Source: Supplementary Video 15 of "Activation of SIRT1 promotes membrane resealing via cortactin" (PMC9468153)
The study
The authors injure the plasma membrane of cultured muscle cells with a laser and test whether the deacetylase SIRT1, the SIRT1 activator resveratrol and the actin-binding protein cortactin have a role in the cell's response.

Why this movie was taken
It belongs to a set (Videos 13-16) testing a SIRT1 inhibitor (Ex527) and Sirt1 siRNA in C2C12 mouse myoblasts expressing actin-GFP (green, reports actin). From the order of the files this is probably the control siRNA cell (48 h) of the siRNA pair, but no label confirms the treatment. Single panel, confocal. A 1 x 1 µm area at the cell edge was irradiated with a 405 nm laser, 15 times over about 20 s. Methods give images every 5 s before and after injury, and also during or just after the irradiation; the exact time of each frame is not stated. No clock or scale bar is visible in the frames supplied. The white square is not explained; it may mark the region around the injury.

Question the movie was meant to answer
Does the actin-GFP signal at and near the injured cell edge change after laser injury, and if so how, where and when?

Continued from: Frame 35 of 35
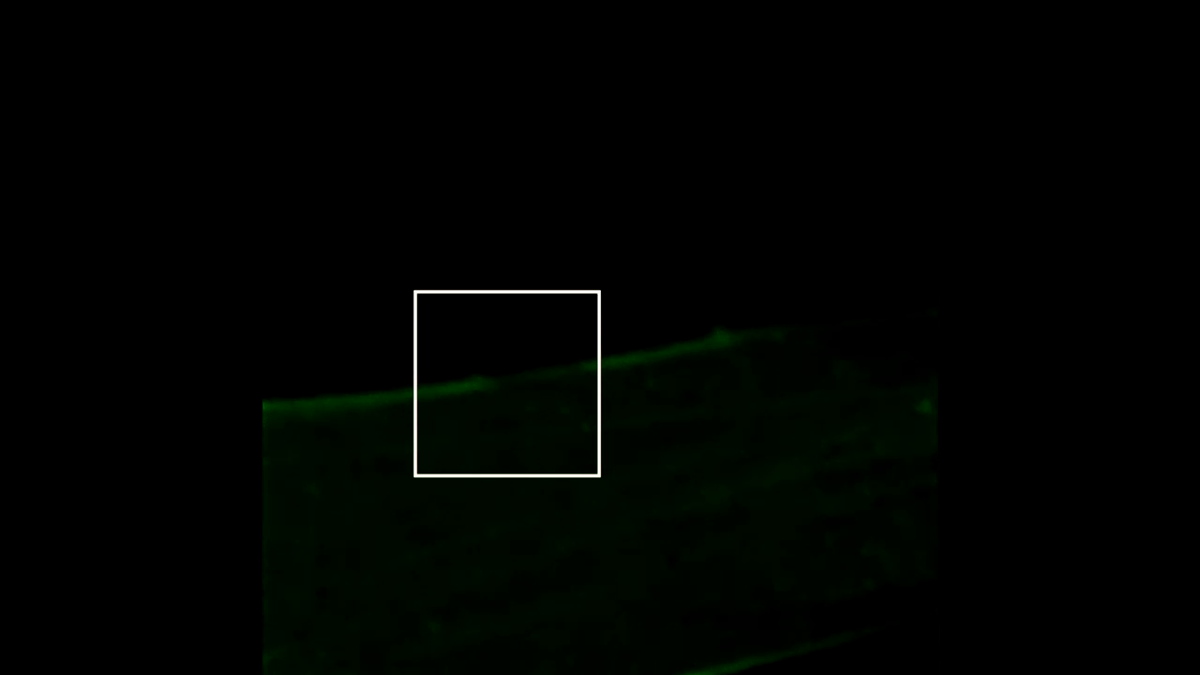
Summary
The myoblast carries a strong actin cable along its injured edge, another along the opposite edge, and stress fibres between them, probably under tension. Frames 1-2 show a stable baseline. In frame 3 the laser has removed actin-GFP sharply from a short length of cable and the area just beneath, through bleaching, filament damage or both; the roughly 20 s irradiation may fall between frames 2 and 3, so later times are counted from frame 3, assuming 5 s per frame. The cytoplasm beneath partly refills within one frame. The stumps then retreat slowly and ever more slowly, widening the gap by about a quarter by frame 10 (35 s), a third by frame 15 (60 s) and nearly a half by frame 20 (85 s), with little change after that. Disassembly at the ends or viscoelastic retraction could explain this. Meanwhile a thin actin-GFP trace returns along the edge line: absent in frame 3, just detectable in frame 4, and about a third as strong as the dimming cable by frame 30 (135 s). It brightens first near one stump, then near the other. No dense patch or new cable forms. Elsewhere, actin spots and edge projections come and go, so actin remodelling probably continues. Fibres and cables fade across the whole cell, the opposite edge cable most of all, so late dimming probably reflects bleaching and focus drift rather than injury.

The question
Yes, the signal changes: actin-GFP drops abruptly at the injured edge between frames 2 and 3, the cable gap widens to about frame 20, and a weak signal recovers slowly along the edge across the gap from frame 4 to about frame 30. No strong accumulation forms at the stumps or in the gap. The smoother trace and slight knob at one stump by frame 35 coincide with blurring and are not evidence of further assembly. The movie answers clearly where and when signal is lost and partly returns, but only partly how, because bleaching and filament loss look alike at first, and subunit exchange and new assembly look alike later. It does not show whether the membrane resealed, and one probable control cell cannot test SIRT1.

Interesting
1. The stumps creep apart without a visible snap-back (frames 3-20), while the edge projection beyond the wound does not move. The cable may be anchored along its length, with filaments disassembling at its ends, or retract viscoelastically near the cut. A fast recoil during irradiation would have been missed. Confidence is high in the widening, low in the cause. Compare low-power bleaching with injury, with and without myosin inhibition or external calcium.

2. A thin actin-GFP trace returns along the original edge line (compare frames 4, 15 and 30) while everything else bleaches. Its size is about what exchange would give if actin turns over in about 5 min, as in stress fibres elsewhere (PMC9639824), but its patchy, two-step appearance and the dark strips beside the stumps hint at local cortical assembly. Confidence is high in the gain relative to the cable, low in its source; a small focus change could contribute. Image a membrane marker and an F-actin probe together, adding an Arp2/3 or formin inhibitor.

3. Edge projections on both sides of the wound arise where the cable was already slightly thickened in frame 1. They may grow from existing actin-rich sites, such as adhesions, rather than be induced by injury. Confidence is moderate in the location, low in the identity. Label paxillin and cortactin, and compare projection rates in uninjured cells.

